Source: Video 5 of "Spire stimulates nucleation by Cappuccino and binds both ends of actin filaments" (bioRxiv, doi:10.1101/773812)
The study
The authors use purified proteins and fly genetics to ask how two Drosophila actin regulators, Spire (Spir) and the formin Cappuccino (Capu), work together to build actin structures. Spire is fixed to beads to mimic its attachment to vesicles in the oocyte.

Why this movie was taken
It shows beads carrying only the N-terminal half of Spire (SpirNT), with no Capu and no profilin, for comparison with beads carrying both proteins. There are no cells. Streptavidin beads 1 µm across (Flash Red dye, shown in the green channel; they look white where they overlap bright actin) were coated with biotinylated SpirNT and put in a flow chamber on a coverslip. Then 1 µM actin, 20% labelled with Oregon Green (shown in magenta), was added. Imaging is by TIRF, which shows only a thin layer near the glass. The movie opens with a title card, then a single panel. The printed clock, apparently min:s, reads 03:15 in the last frame; the frame interval is not stated. Scale bar 10 µm.

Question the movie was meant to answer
What happens to actin around and between beads carrying SpirNT alone, and how does it change over time?

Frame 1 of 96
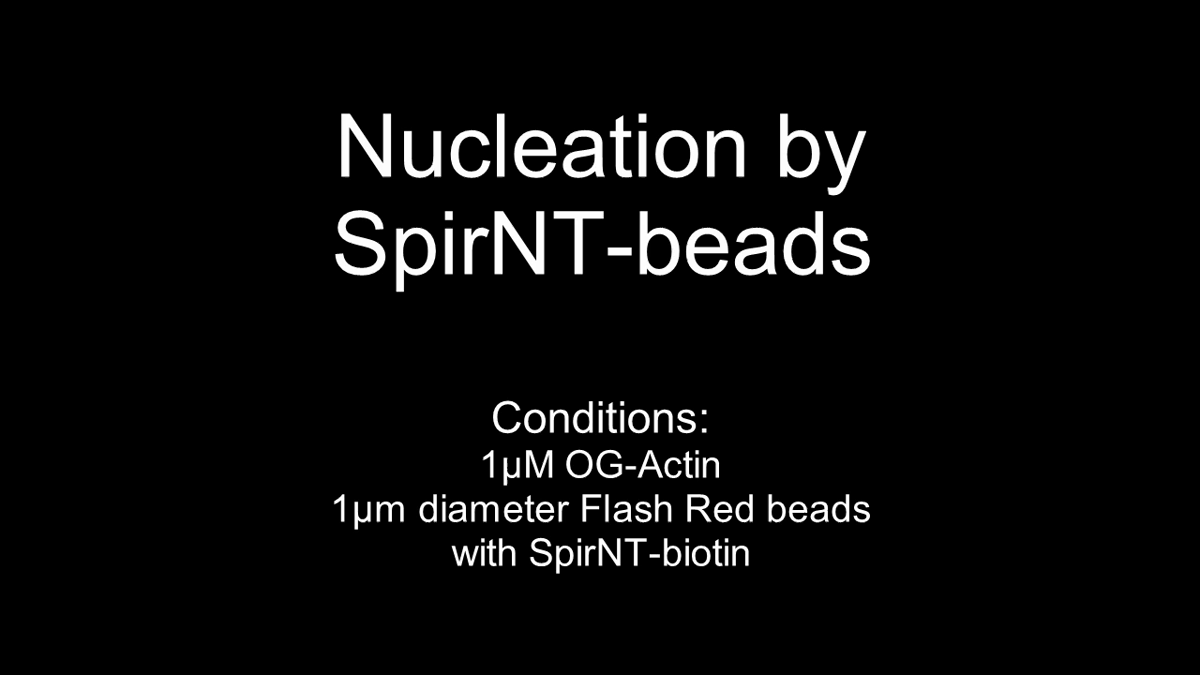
SpirNT is the actin-binding half of Spire. Its four WH2 domains each bind an actin monomer, and together they help assemble the small cluster from which a filament can grow, a step that is slow for actin alone. Its KIND domain normally binds the tail of the formin Capu, which can nucleate filaments and stay on their fast-growing barbed ends. In the fly oocyte the two proteins are both needed for a cytoplasmic actin mesh that restrains premature streaming and supports polarity. Here the beads stand in for Spire-bearing vesicles, and Capu and profilin are absent, so the test is what clustered SpirNT can do by itself.

At 1 µM, actin is above the known critical concentration of barbed ends, so any nucleus formed should elongate, probably by a micrometre or two per minute. Filaments could stay attached to the beads, be released after nucleation, or arise spontaneously in solution, which profilin is not there to suppress. Where filaments first appear, and whether they stay anchored, should help separate these possibilities. SpirNT could also simply hold monomers on the bead.

This frame is a title card confirming actin and SpirNT-beads, so it shows nothing yet about assembly; its word "nucleation" is the authors' interpretation.

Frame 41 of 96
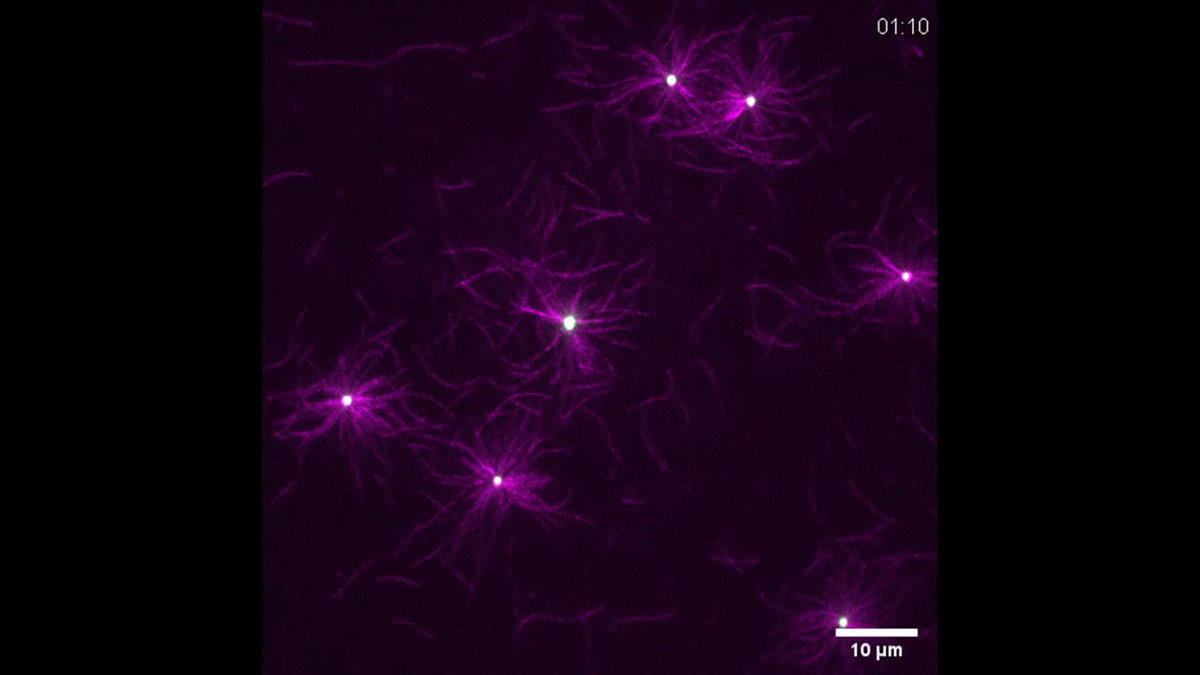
Bead-bound SpirNT is supporting abundant filament assembly without Capu. By 01:10 all seven beads sit at the centre of an aster, with actin densest at the bead and most arms reaching roughly 5–10 µm. Clustered WH2 domains are probably nucleating filaments and holding some by one end. This weakens the idea that SpirNT merely sequesters monomers, though capture of filaments formed elsewhere is still possible. Which end is anchored, and where subunits add, cannot be read from this frame.

Many filaments have no visible connection to a bead. They are commonest around and between asters, as expected if SpirNT nucleates and then lets go, but spontaneous nucleation probably contributes too. The longest, near 20 µm, may be several filaments annealed or overlapping.

When assembly began is uncertain. The textbook barbed-end rate for 1 µM actin is about 1.6 µm per minute (constants in PMC4375888), which would need several minutes and so a start before the clock's zero. But a filament held by a SpirNT bead in a companion movie at 600 nM actin lengthens at about 3 µm per minute by its own scale bar and clock, so these arms could also have grown within the printed time.

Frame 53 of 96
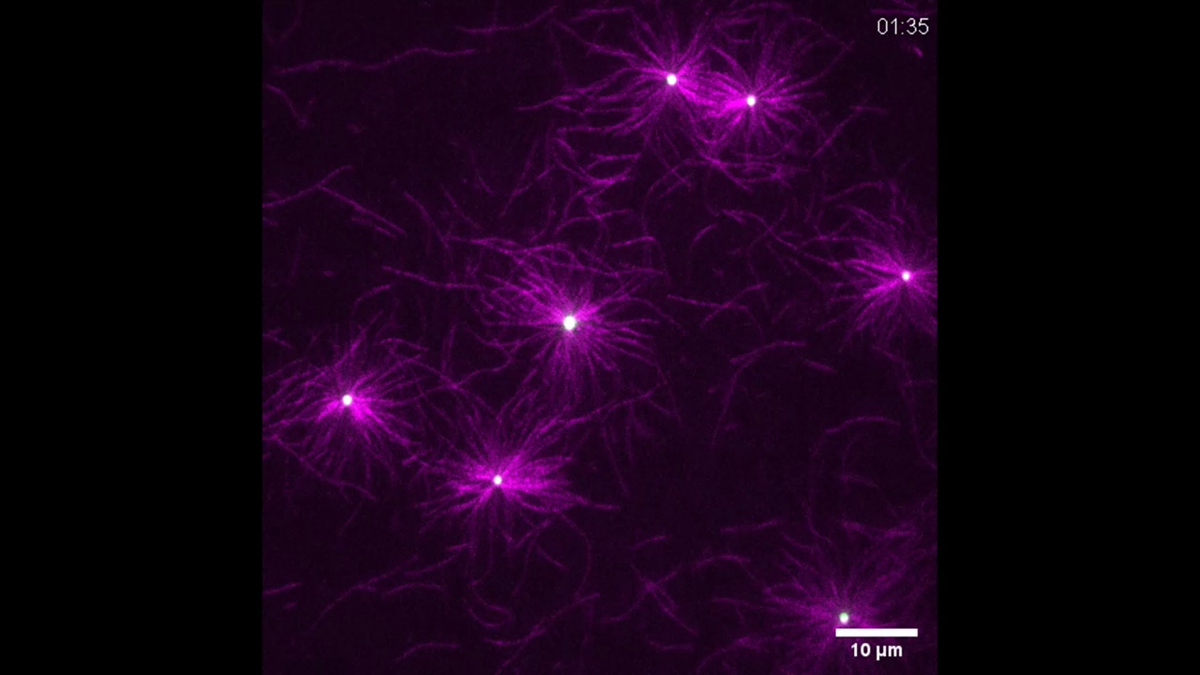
The beads keep gaining filaments, so SpirNT is sustaining actin assembly rather than giving one early burst. From 01:10 to 01:35 the asters become denser and larger, most clearly around the central bead, where a few separate arms become an almost complete halo. The zone in which filaments point at a bead widens on average from about 6 to nearly 10 µm, so the asters gain both filament number and reach.

That spread is faster than textbook elongation, which would add about 0.7 µm in 25 s, so growth alone probably does not explain it. Arms already growing from the bead must also be entering the thin TIRF layer, and some may be captured. Landing is plain among the unattached filaments: one about 12 µm long becomes clear near 01:25, where only a faint shorter stretch showed 5 s earlier.

Arms change direction while still converging on the bead, which supports attachment near one end. Unattached filaments shift and also become more numerous, so they are not firmly fixed to the glass. Between the two neighbouring beads, arms interdigitate in a loose bridge, but the beads stay 10.1 µm apart and real cross-linking is unproven. The bead farthest from the others shifts about 0.5 µm, while the rest stay put, so it is not rigidly stuck.

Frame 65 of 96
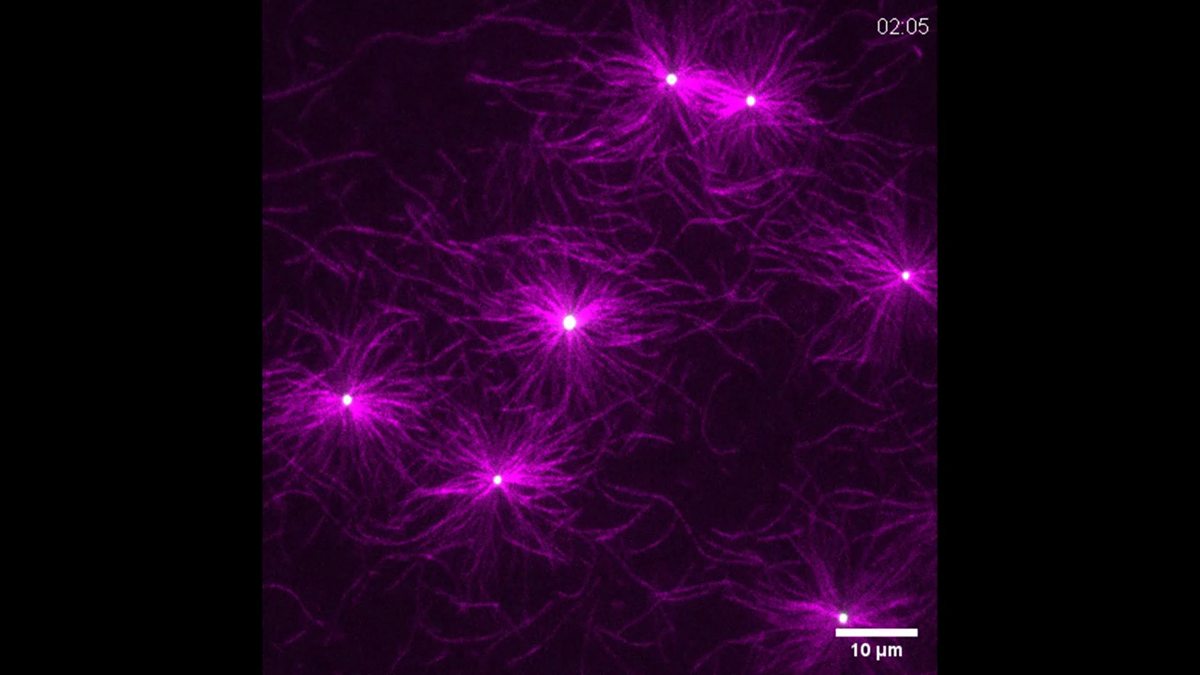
Filament mass is still rising on every bead and in the spaces between them, with no sign of a plateau, so free actin has probably not yet fallen near the critical concentration. From 01:35 to 02:05 actin signal above background rises by roughly half, and the aster cores brighten steadily. The asters also spread, from nearly 10 to about 11.5 µm, or some 1.5–2 µm in 30 s. That is about twice textbook elongation, so filaments may be growing faster than expected or more arms may be settling into the TIRF layer. SpirNT is probably still adding or retaining filaments as well, because the cores gain signal while the edges advance.

Unattached filaments multiply and often look longer, most clearly between the central bead and the close pair. They bend and shift between moments, so individual filaments cannot be traced back to a bead; release, spontaneous nucleation and annealing all remain possible.

The close pair's arms now overlap in an almost continuous bridge. The beads keep their spacing, as expected without motors, but if they are stuck to the glass this would not reveal weak forces between them.

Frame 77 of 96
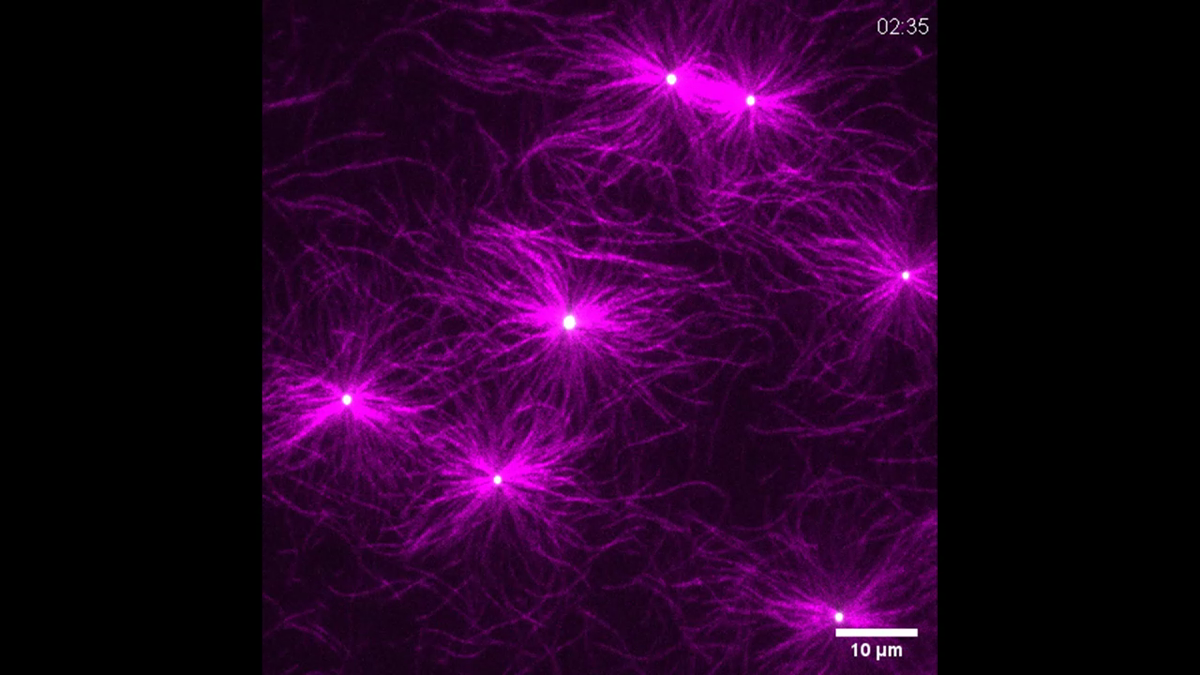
Actin assembly continues without an obvious plateau, and the SpirNT asters now interpenetrate. From 02:05 to 02:35 their cores brighten and arms become more crowded, many reaching 10 µm or more, so the central, left and lower asters meet at their edges. Polymer is also still accumulating between asters, where the source of individual filaments remains unresolved.

On the central bead, a group of arms gathers from about 02:20 into a curved plume that persists while still converging on the bead. Flexible filaments held near one end could do this by thermal bending, flow or contact with the surrounding filaments. Lateral bundling is possible, but no cross-linker is listed.

The close pair's bridge thickens, yet their spacing holds. From about 02:15 its outer filaments bow away from the line joining the beads, leaving narrow gaps beneath them. Filaments longer than the 10 µm between beads would bow like this if held or blocked at both ends, but overlapping bent arms could look the same.

The bead farthest from the others slides gradually by about 0.5 µm between 02:10 and 02:35, while the others move less than 0.1 µm. Slipping with flow or a push from filaments could explain it; the motion alone cannot demonstrate actin-generated force.

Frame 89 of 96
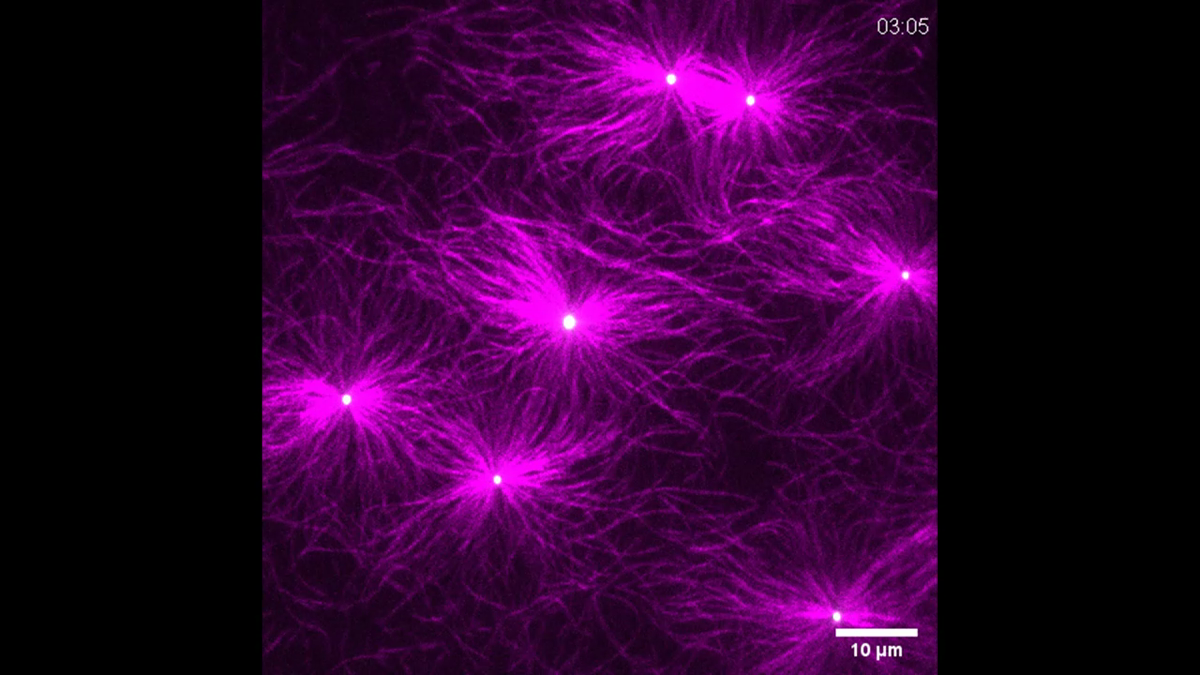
SpirNT beads are still gaining filaments without Capu, and assembly shows no levelling off by 03:05. Actin signal across the field rises at least as fast from 02:35 as at any earlier time, even though the cores are saturated in this display and hide part of the gain. More growing ends would explain such sustained accumulation, so nucleation is probably still adding them. The dense cores widen, most around the central, left and close-pair beads, and the zone of arms pointing at each bead spreads from about 12 to 14 µm, so the outer edges advance too.

On the central bead, the curved plume opens into a broad fan while its arms still converge on the bead. That weakens the idea of stable bundling and favours temporary alignment of flexible, tethered filaments. Arms from the close pair become a clearer curtain from about 02:50, meeting the tips of the right-hand aster's arms. Crowding and overlap explain this without cross-linkers.

Arms stay tethered as they bend, but the held end remains unknown here; mammalian Spire can cap barbed ends in other work (PMC3934834).

The close pair keeps its spacing, and bowed filaments with a gap beneath them persist along one side of its bridge. The isolated bead shifts perhaps 0.3 µm, too little to establish a push from actin.

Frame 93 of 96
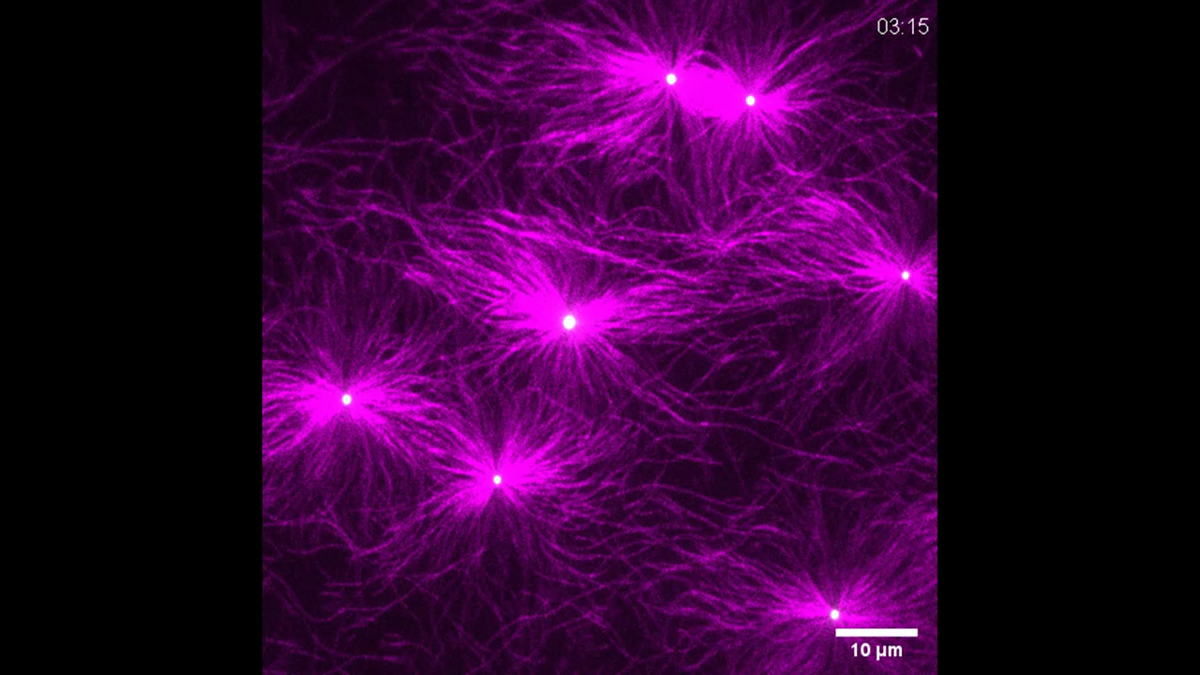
SpirNT-driven assembly has not stopped: over these 10 s actin signal above background still rises by about 8%, with no slowing beyond the usual fluctuation. The larger visible changes are existing filaments bending and moving in and out of the thin TIRF layer, because each filament should gain well under a micrometre in this time. The central bead's arms sweep into a broader fan, and its other side now meets the right-hand aster's arms across a once sparser gap. All still converge on their beads, so the attachments outlast the bending.

Between the close pair, the bowed edge of the bridge is redrawn rather than newly formed. The earlier gap beneath it largely fills at 03:10, and by 03:15 a filament or thin group arches farther out over a fresh gap. Filaments longer than the roughly 10 µm between beads would bow like this if growing while held, or blocked, at both beads. Buckling is therefore plausible, but the arcs change from moment to moment, so overlapping bent arms fit equally well. The spacing does not change.

The isolated bead shifts another 0.3–0.4 µm. Repeated small movements suggest loose attachment, with flow or filament pushing still unresolved.

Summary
SpirNT uses four WH2 domains to gather actin monomers into a nucleus that can elongate. Crowded on a bead, it probably creates filaments and keeps many of them tethered near one end, without Capu or profilin. The earliest assembly is not seen. By 01:10 all seven beads already carry asters, with most arms about 5–10 µm long, and separate filaments lie between them. From 01:10 to 02:05 the asters fill in and spread: the zone where filaments point at a bead widens from about 6 to 11.5 µm, so both number and reach increase near the glass. By 02:35 many arms reach 10 µm or more and neighbouring asters interpenetrate. By 03:05 the cores are wide and saturated in the display, and a loose network fills much of the space between beads. At 03:15 the asters reach nearly 15 µm, and arms still bend and sweep while converging on their beads. Signal across the field rises faster late than at the start, so there is no plateau and polymerizable actin probably remains available.

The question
SpirNT beads alone become centres of dense, persistent actin asters, while filaments also accumulate between them. Asters thicken, roughly double in radius and overlap from 01:10 to 03:15 (frames 41, 53, 65, 89 and 93). The movie answers clearly what happens to actin and how it changes. It answers only partly how. Bead-centred growth on every bead strongly suggests local nucleation and retention, but capture could contribute, since no birth event is seen and there is no bare-bead control. The spread exceeds textbook elongation of about 1.6 µm per minute (constants in PMC4375888); faster growth and arms entering the TIRF layer could both contribute. A companion movie of a smaller SpirNT bead, also without profilin, shows one filament lengthening while held at the bead for almost two minutes, which supports tethering. Filaments between beads could be released or spontaneous. The anchored end and the growing end cannot be judged here.

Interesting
1. Filaments along the close pair's bridge bow outward over small gaps from about 02:15, and arch farthest at 03:15 (frames 77, 89 and 93), while the beads stay 10.1 µm apart. Filaments may be growing against or between two SpirNT surfaces and buckling. Confidence is low, because the arcs are redrawn between moments and bent overlapping arms look similar. Sparse two-colour actin, added in sequence, would show whether single filaments span both beads and where they grow.

2. The isolated bead drifts about 0.5 µm by 01:35 and a further 1.1 µm between 02:05 and 03:15, while the others move no more than about 0.1 µm. Its own filaments might push it, but loose attachment with flow is equally plausible. The movement is clear; the cause is not. Stopping growth with latrunculin, comparing bare beads and adding tracers for flow would separate these.

3. All seven asters become brighter along one shared axis than across it, by about 1.4- to 1.8-fold at 03:15 (frames 89 and 93). Filaments far from beads favour the same axis from 01:10, and so do filaments in the companion movie with Capu and profilin. Crowding or patchy SpirNT therefore explains it poorly; chamber flow, or polarized illumination that favours one filament orientation, is more likely. I am confident of the pattern and unsure of the cause. Rotating the chamber relative to the microscope and to flow would test it.

